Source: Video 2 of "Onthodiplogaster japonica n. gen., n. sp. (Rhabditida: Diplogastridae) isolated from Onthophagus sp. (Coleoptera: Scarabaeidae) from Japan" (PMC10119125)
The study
The authors describe a nematode isolated from a dung beetle, kept in culture on E. coli OP50 (strain NKZ390). They examine its mouth (stoma) and body form, place it in a phylogeny, and test which foods it uses by moving it onto another nematode or onto fungi.

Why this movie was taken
It belongs to the feeding tests. Washed nematodes of mixed stages were put on plates with the potential prey nematode Acrobeloides sp., grown on NGM with E. coli OP50, and watched under dissecting and light microscopes. The supplement lists the filmed animal as a large adult female. There is one panel and no fluorescent marker; colours come from the optics and camera. No clock, scale bar or labels are visible in the two frames seen, and the frame interval is not stated. The movie was identified from file number and caption; Video 1 shows the same kind of test, so a swap cannot be fully excluded.

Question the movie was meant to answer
How does the female behave towards Acrobeloides material, and how do her head, mouth and pharynx move?

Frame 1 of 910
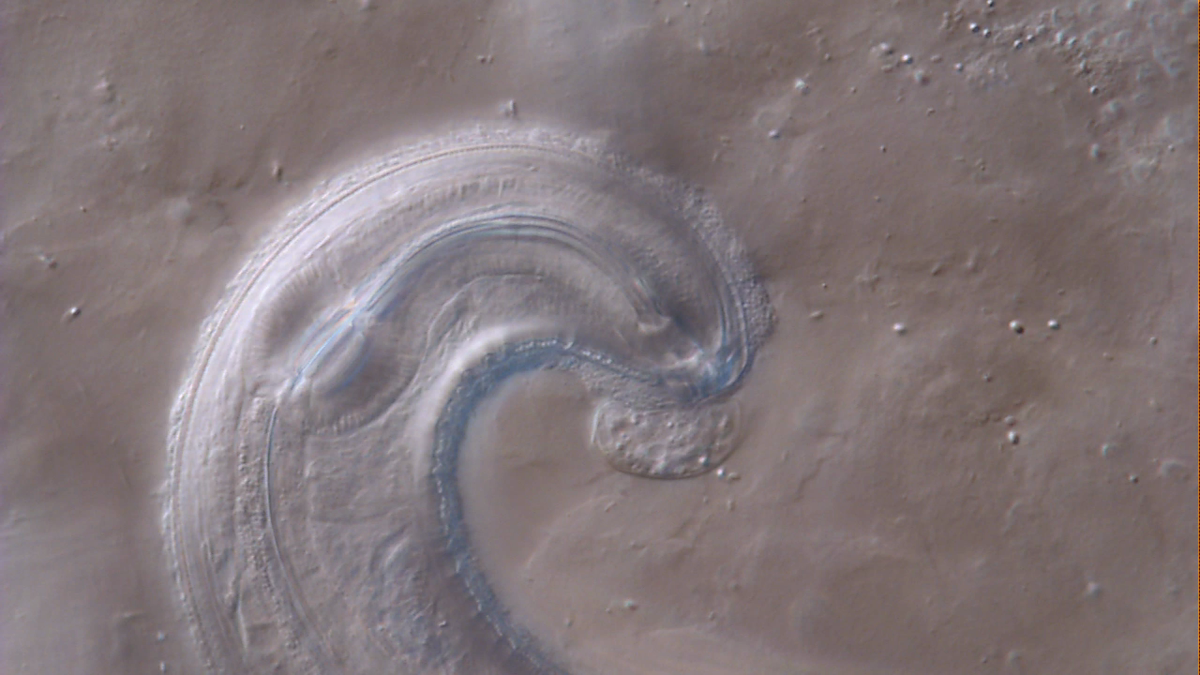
The animal is a female of *Onthodiplogaster*, a diplogastrid nematode, and her head is bent sharply so that her mouth meets a small oval body. The authors list the scene as feeding on a prey body, presumably *Acrobeloides*; the body's thin, double-contoured boundary and coarsely granular contents would fit a stretch of prey inside loosened cuticle, though one view cannot prove its identity.

In diplogastrids generally, a hardened stoma, often bearing teeth, opens into a muscular corpus that ends in a median bulb. Radial muscles pull the cuticle-lined lumen open to draw food in, and relaxation lets it close. Behind the bulb, a slender isthmus leads to a largely glandular basal bulb that lacks the grinder of C. elegans, so food must be opened or swallowed without later crushing. Here the refractile lumen runs from the stoma through the corpus into the bulb, whose striations mark its radial muscle, then continues as a thin line within the isthmus.

The test is whether a bacteria-fed animal will also take nematode tissue, which would require gripping or piercing with the stoma and then pumping. At this moment she is in contact, and a few refractile grains lie just outside the body near her lips. Her bend, made by body-wall muscle, may be holding her lips against it, but one frame cannot distinguish probing from biting, or show whether the pharynx is pumping.

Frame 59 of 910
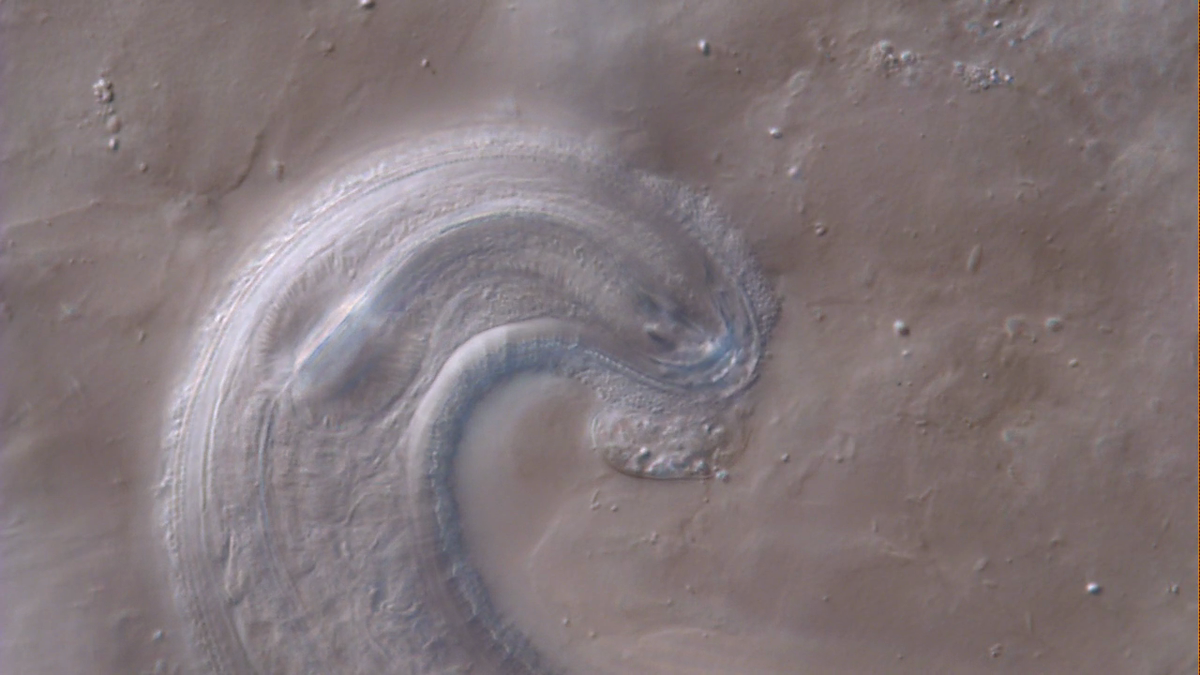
The female's pharynx makes one full stroke while her body-wall muscles hold the head curled against the prey. The bulb lining closes from a partly open state in the first few frames, then at about frame 29 separates into two lines around an open lens, and shuts again by about frame 45. Focus holds steady through this stroke, so radial muscle is pulling the cuticle lining apart to make suction, then relaxing.

As the bulb opens, the refractile base of the stoma slides toward the lips by roughly a fifth of the bulb's length, and it slides back as the bulb closes. In another diplogastrid, *Neodiplogaster*, the stoma is likewise pushed forward as the anterior pharynx opens (PMC4873264).

The prey body responds at once: it becomes shorter and rounder and its margin tightens toward her lips, then it relaxes almost to its former outline. It is therefore soft and held in a seal or grip at the mouth. No material can be followed along the lumen, and the late change around the stoma comes largely from refocusing, so it cannot be read as a bite.

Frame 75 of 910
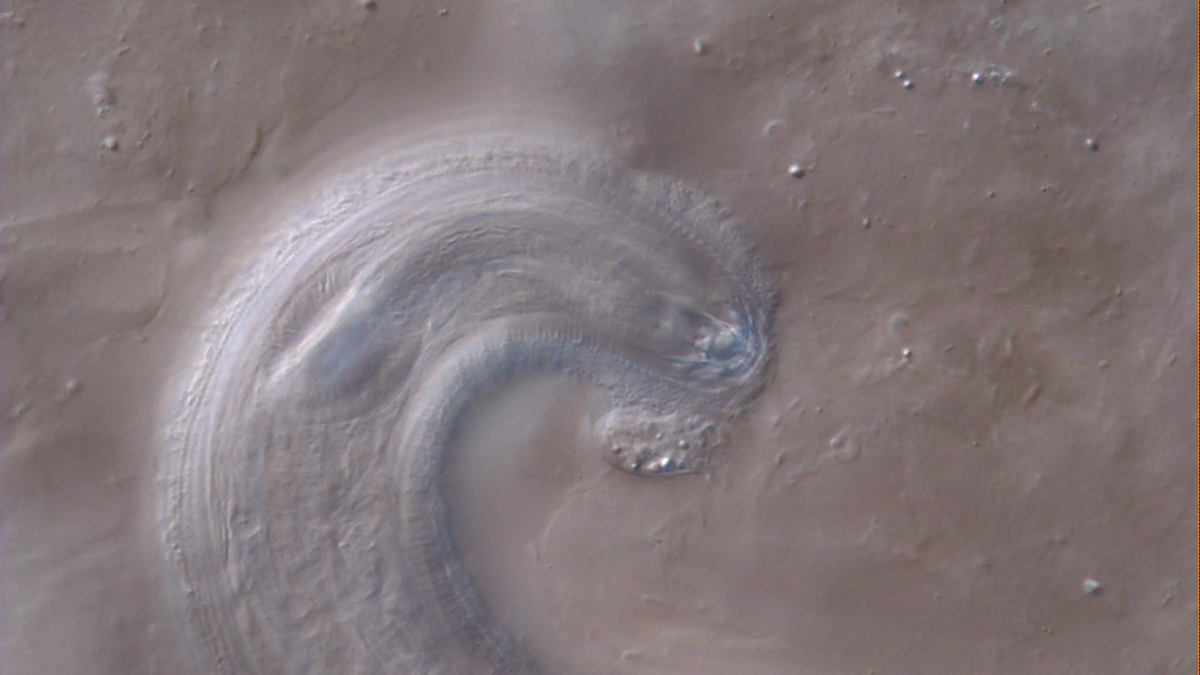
The female holds her grip posture and shows no clear pumping stroke or bite in this short interval, so she rests between strokes with her mouth on the prey. Her body-wall muscles keep the head curled with the lips close to the oval body, and that steady bend suggests sustained contact rather than a passing touch. The thickened cuticle lining of the median bulb stays a broad, refractile plate for most of the interval, with the striated radial muscle around it, then softens. Surface texture on the body wall sharpens at the same time, so this loss comes mostly from refocusing and cannot be counted as the lumen closing.

The refractile stoma walls also become more distinct at the head tip, but the same focal change could explain that, so tooth movement remains unproven. The prey keeps its coarse granules and approximate size. Its free margin is smooth, but the end nearest her mouth looks ragged, with loose grains beside it, so the prey may already be open there; no flow of contents is seen.

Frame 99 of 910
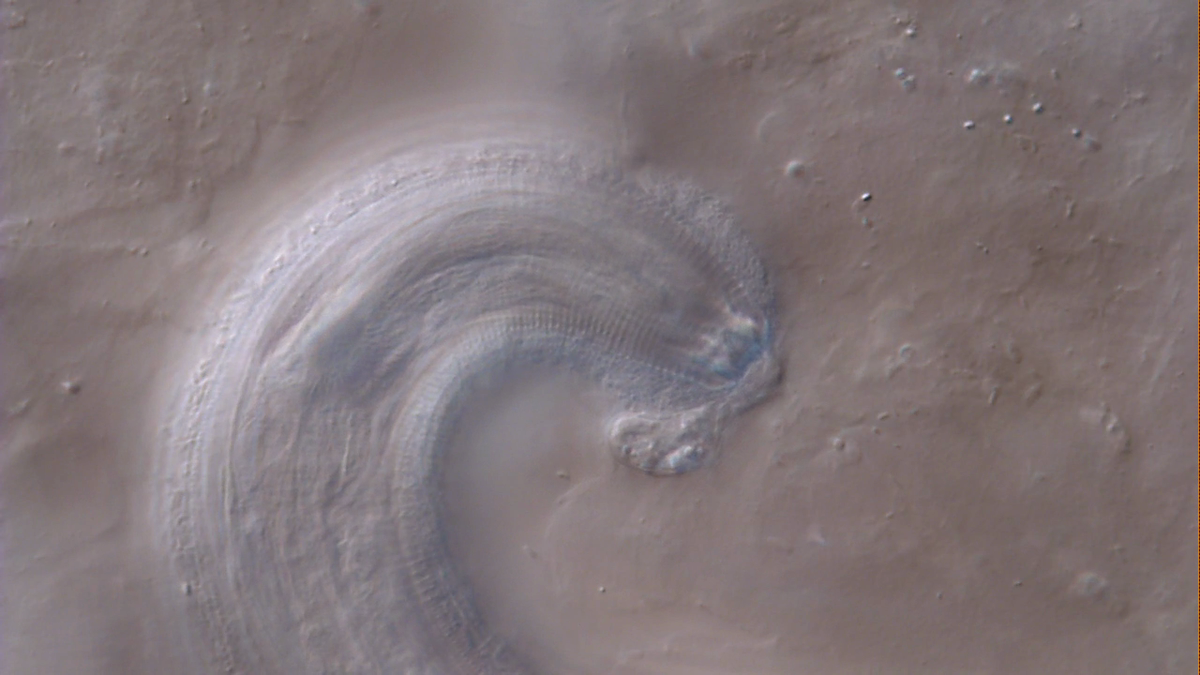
The female tugs on the prey again, probably with another pharyngeal stroke. From about frame 77 the prey's far edge is drawn toward her lips and the whole body becomes shorter and rounder; by about frame 91 it has slid most of the way back and lengthened. The bulb's broad cuticle plate thins into faint lines within a rounder bulb outline over the same frames and re-forms as the prey is released. Focus is shallow here, so the stroke is less certain than the first one, but the timing fits suction by radial muscle. The trunk holds still, while the head tip shifts outward and could add some drag.

The partial rebound shows again that the prey is soft and deformable. Its contents now look like fewer, coarser clumps, and a strand-like continuity joins it to the lip region during the rest that follows, as if tissue stayed attached at her mouth. No leak or swallowed particle is visible.

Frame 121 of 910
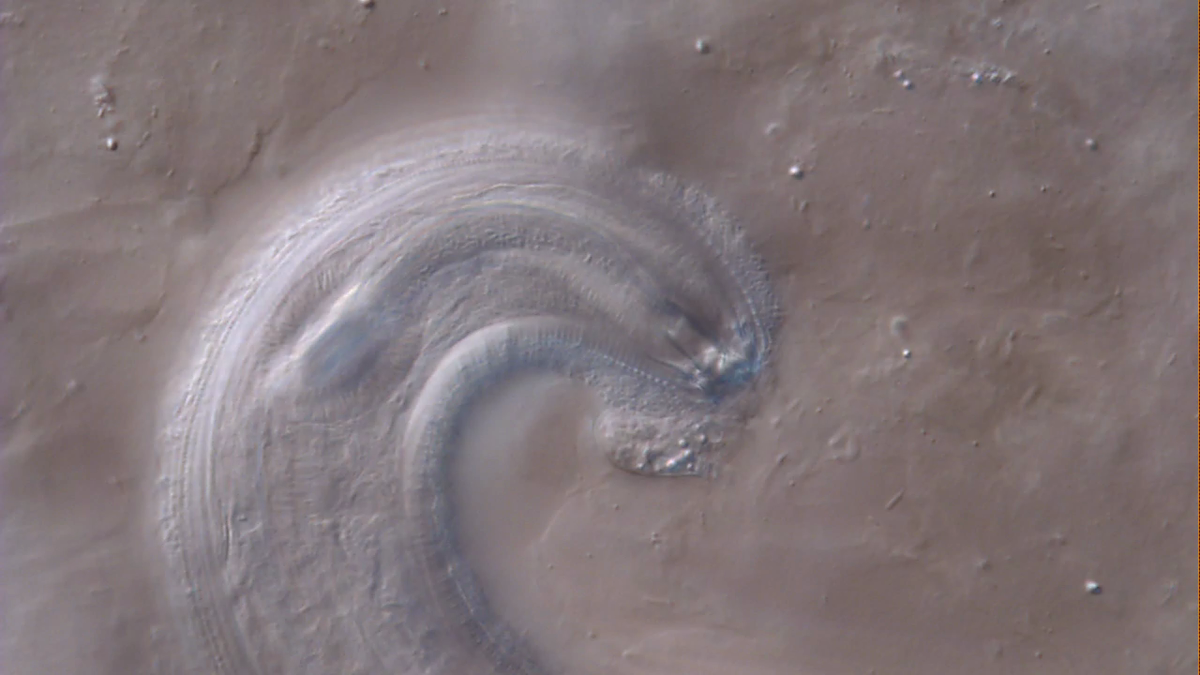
The female pauses in her tugging while her body-wall muscles hold the head curled over the food object. For most of this interval her neck, lips and the object keep their positions, so the pull and rebound seen earlier look like a brief episode within a longer hold, not a steady rhythm. She may be gripping passively, or making stoma movements too small to see.

Near the end, focus moves deeper and brings the median bulb's refractile cuticle plate and the stoma walls back into view. Their reappearance therefore shows neither a pump stroke nor a tooth movement, though it confirms that the bulb lining is still in place and the stoma still lies beside the object.

At this depth the object is a loose cluster of refractile granules with a poorly defined margin against her head, which fits soft tissue or yolky material better than an intact egg. The strand suggested earlier is no longer distinct, so it may have been only overlapping surface. No granule can be followed into her mouth.

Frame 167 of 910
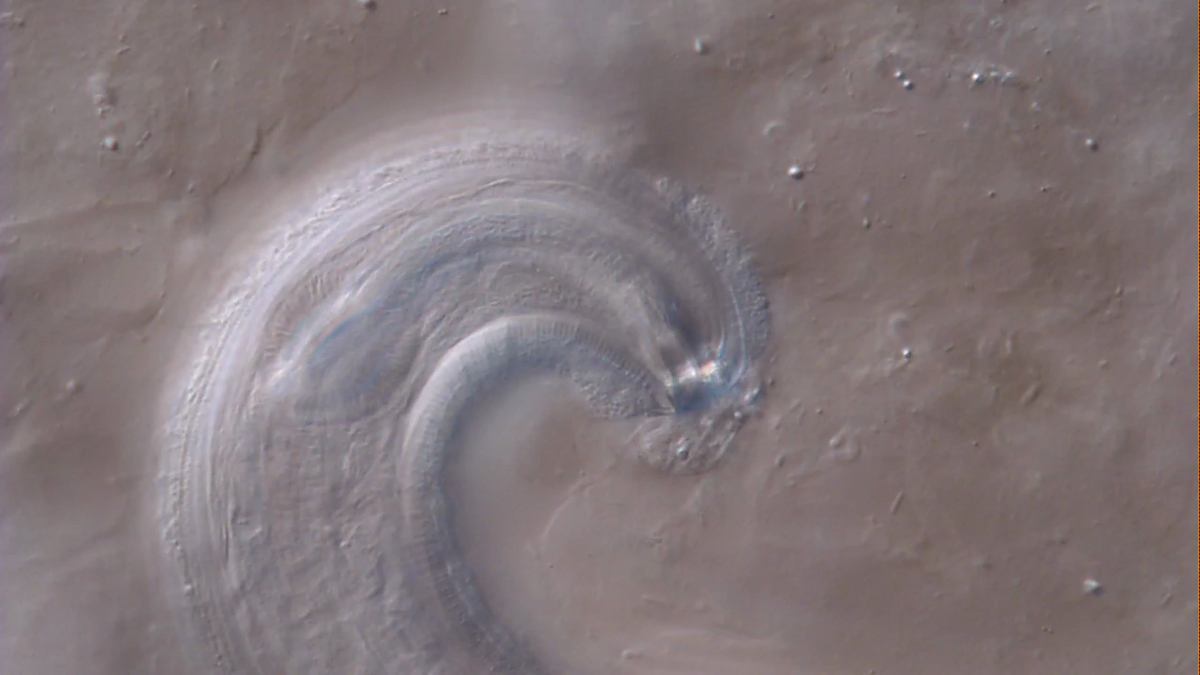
The female tugs on the prey again, coupling a pull at the mouth to a pharyngeal stroke. Early in this interval the prey's far edge is drawn toward her lips and it becomes rounder, then it slides back and lengthens. After a quieter hold it is drawn in once more, now partly tucked under the lips, while the refractile stoma walls look shorter and broader. My earlier reading of the tug as a single brief episode was therefore wrong: it recurs.

The broad cuticle plate of the median bulb fades at the first pull, stays distinct during the hold, then gives way to thin lines within a clear bulb outline at the second. That pairing favours suction by radial muscle, although focus shifts briefly at the second pull.

During this second pull the prey also changes: many of its coarse refractile granules disappear from view, bright beads line up along its edge beside her lips, and a faint strand of material begins to lie on the agar next to it. Some contents are therefore probably being squeezed or torn out as she pulls. No granule is seen entering the stoma, so swallowing remains unshown.

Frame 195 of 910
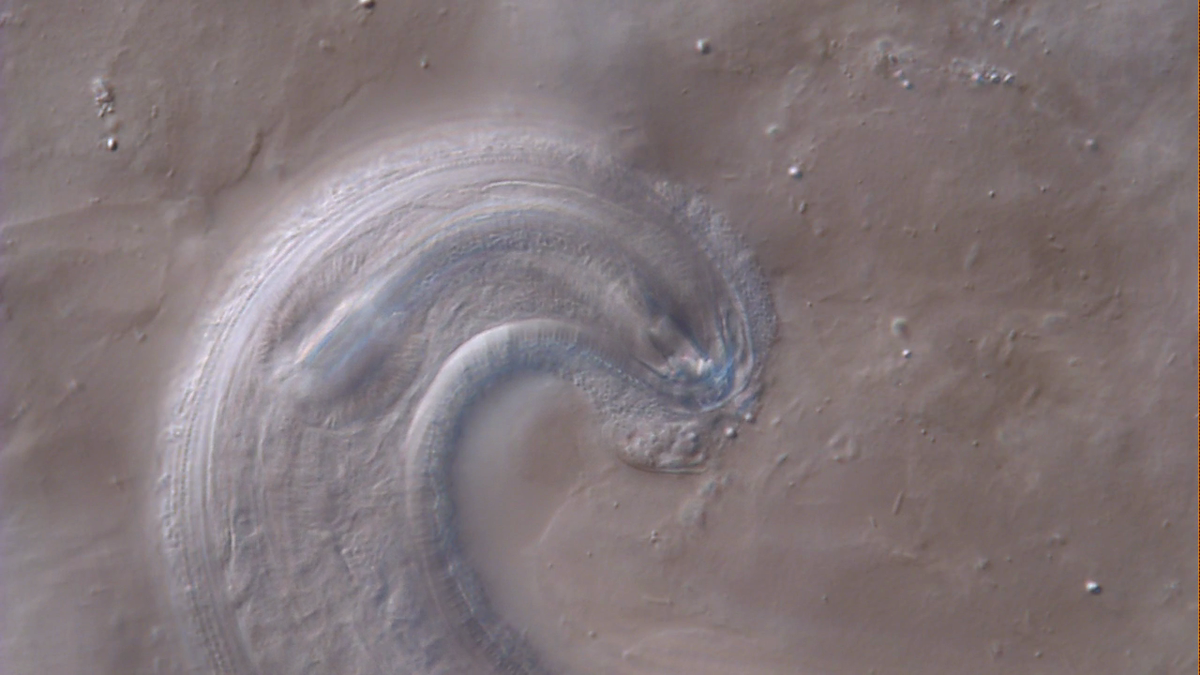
The female's pharynx pulls on the prey in step with its own strokes, and prey contents have escaped onto the agar. The prey starts tucked against her lips, slides out, is drawn in again, then moves back out. Each time it is drawn in, thin separated lines replace the broad refractile plate in the median bulb and the stoma walls look shorter and broader; as it slides out, the plate returns and the stoma lengthens. Radial muscles are probably pulling the bulb's cuticle plates apart on the inward stroke, letting them close on release. In *Pristionchus*, tooth movement keeps close to one per pump during predation (PMC5677172); here the stoma moves with the pump, but a tooth strike is not resolved.

As the first pull relaxes, pale lumps build up just beyond the prey and stay there through the second stroke. They lie where the agar was bare earlier at a similar focal depth, so they are probably leaked body contents rather than a focus effect. The prey keeps a smooth margin but is now smaller, with far fewer coarse granules. Leakage accounts for part of that loss, and ingestion could account for more, though no particle is seen entering her mouth.

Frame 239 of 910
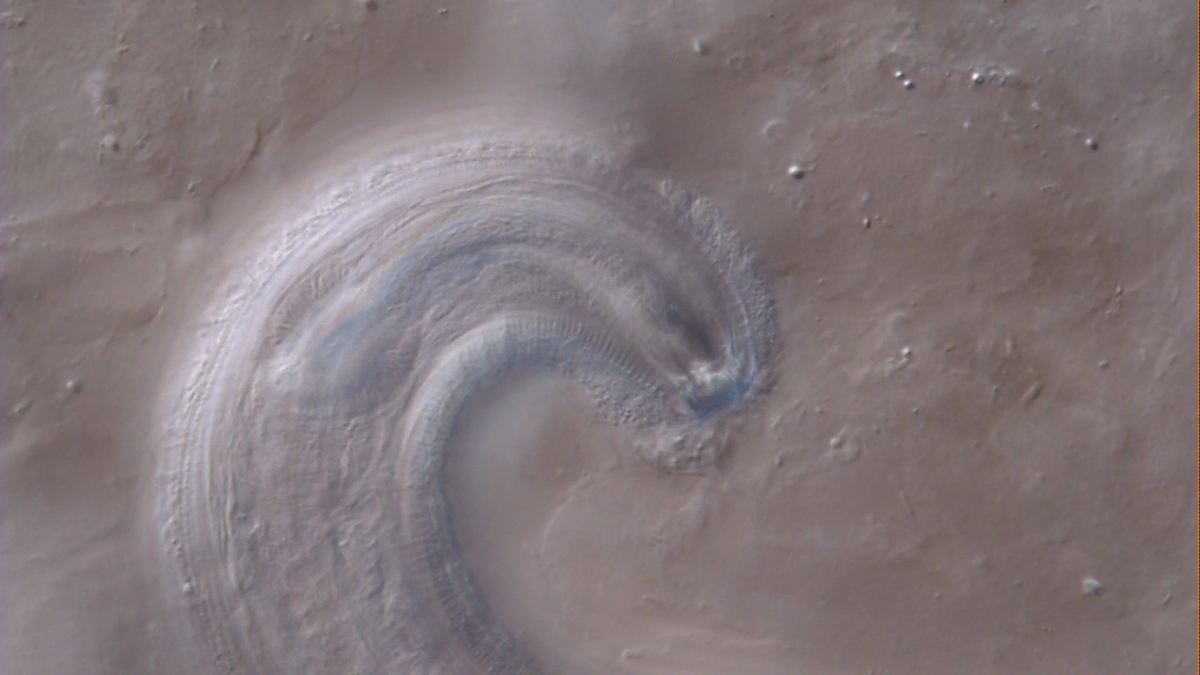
The female keeps pumping, and the prey still moves with each stroke, though less at some than at others. In the median bulb the broad refractile plate gives way to thin, separated lines, returns, separates again, then returns, which is radial muscle pulling the cuticle lining apart and releasing it twice. At the first, brief opening the prey's margins draw in only slightly and then relax to nearly the same outline; at the second, longer opening it rounds up clearly against her lips. A stronger pull probably needs a longer stroke or a firmer lip seal as well as suction.

By the end a third stroke is starting: the bulb plate is fading into lines, the stoma walls are drawing together and broadening, and the prey is becoming shorter against her lips. Focus is drifting shallower over this interval, so the contrast change in the bulb alone would be weak evidence, but the three changes come together as in earlier strokes. The remaining granules stay in a cluster outside the mouth, and none can be followed inward.

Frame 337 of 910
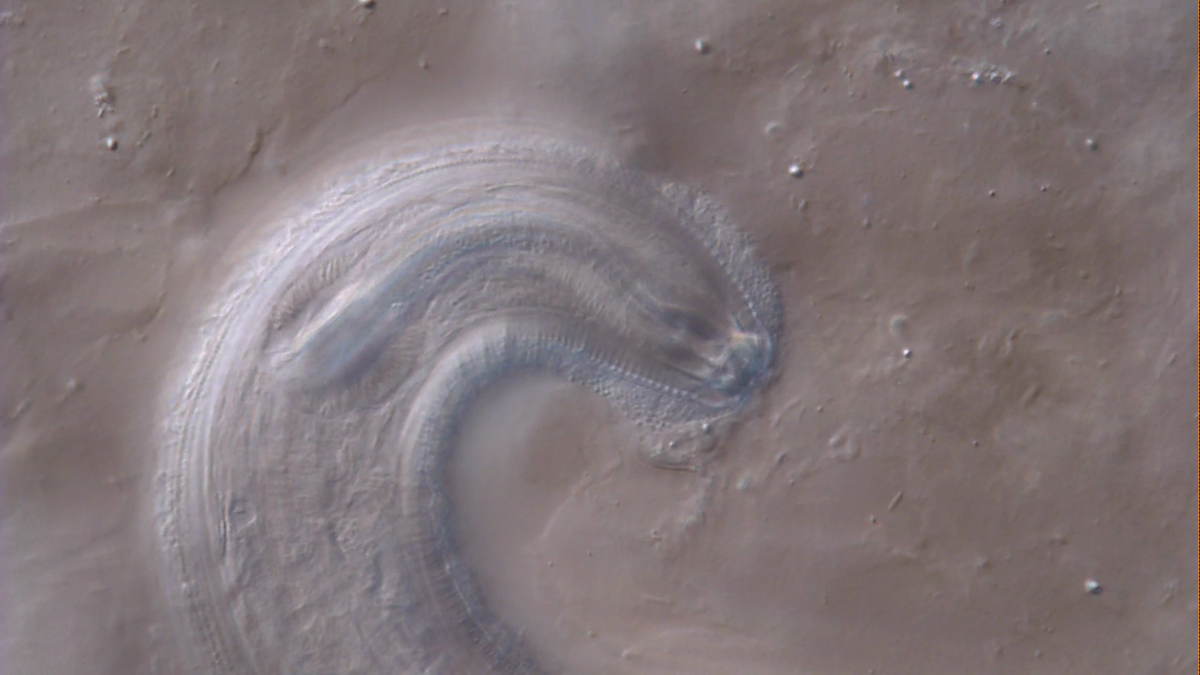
The female keeps pumping slowly on the prey, then turns her mouth away from it. The stroke already under way finishes, two more follow near frames 260 and 297, and a shorter one comes near frame 331. Each of the first three lasts about 11 to 13 frames, with thin separated lines replacing the bulb's broad cuticle plate, the stoma drawing together and the prey gathering against her lips before relaxing. Between them the plate re-forms, showing rest with a closed lining.

From about frame 311 the lips and stoma swing toward the outer side of the head bend while the trunk stays put. Small anterior body-wall muscles are probably turning the head tip. The prey is left behind rather than carried along, so it is not firmly attached to the mouth, and she is probably loosening her hold.

The remaining prey is smaller, shorter and less granular than before, with a folded margin. Repeated suction has probably emptied part of it, since this decline continues while the agar nearby stays in focus, but some may lie hidden under her head and no particle is seen entering the mouth.

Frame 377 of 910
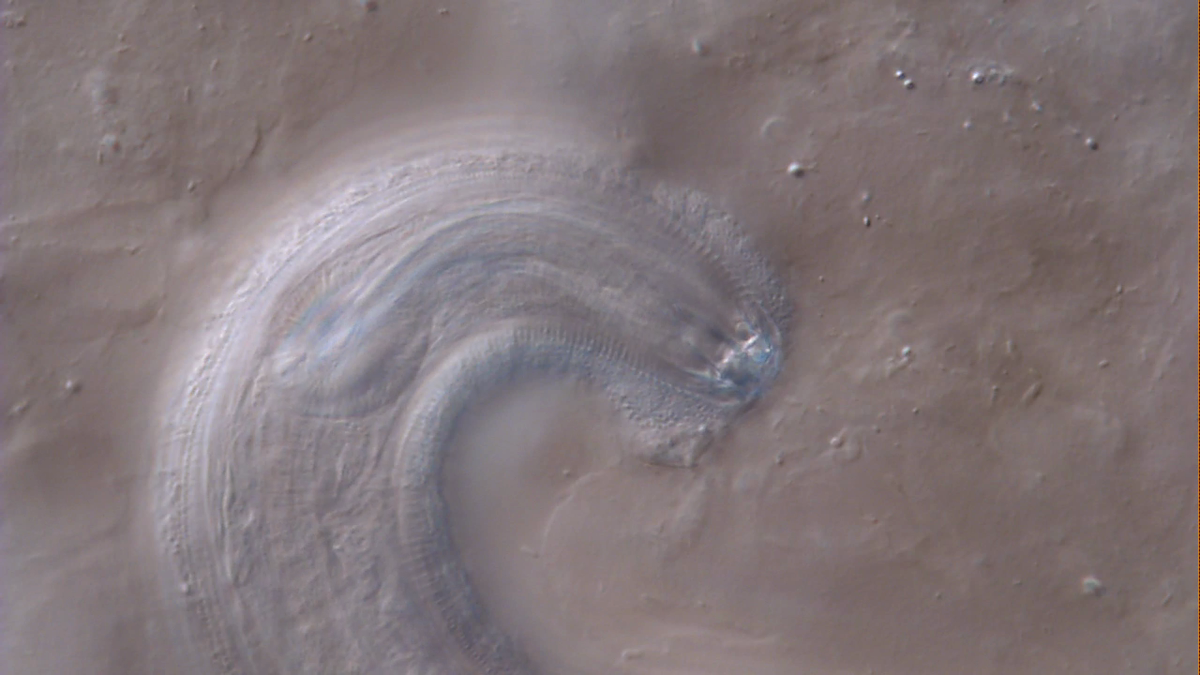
The female's pharynx now pumps in quick, short strokes while her mouth is turned away from the prey. Three openings occur in this interval, near frames 343, 353 and 377, each only about 5 to 6 frames long, roughly half the duration of the strokes she made with her lips on the prey. In each, thin separated lines replace the median bulb's broad cuticle plate within a rounder bulb outline, then the plate returns; the last is open at the end of the interval. The agar and body-wall annuli change little across these strokes, so radial muscle rather than refocusing opens the lining.

The prey stays as a small, crumpled remnant beneath her head and hardly moves as the bulb opens. That contrasts with the earlier tugging and shows that suction deforms the prey only when the lips are applied to it. She may be drawing in fluid or bacteria, or clearing the lumen of what she has already taken in.

The refractile stoma walls look broad and bright because the head tip has tilted, and no tooth strike is resolved.

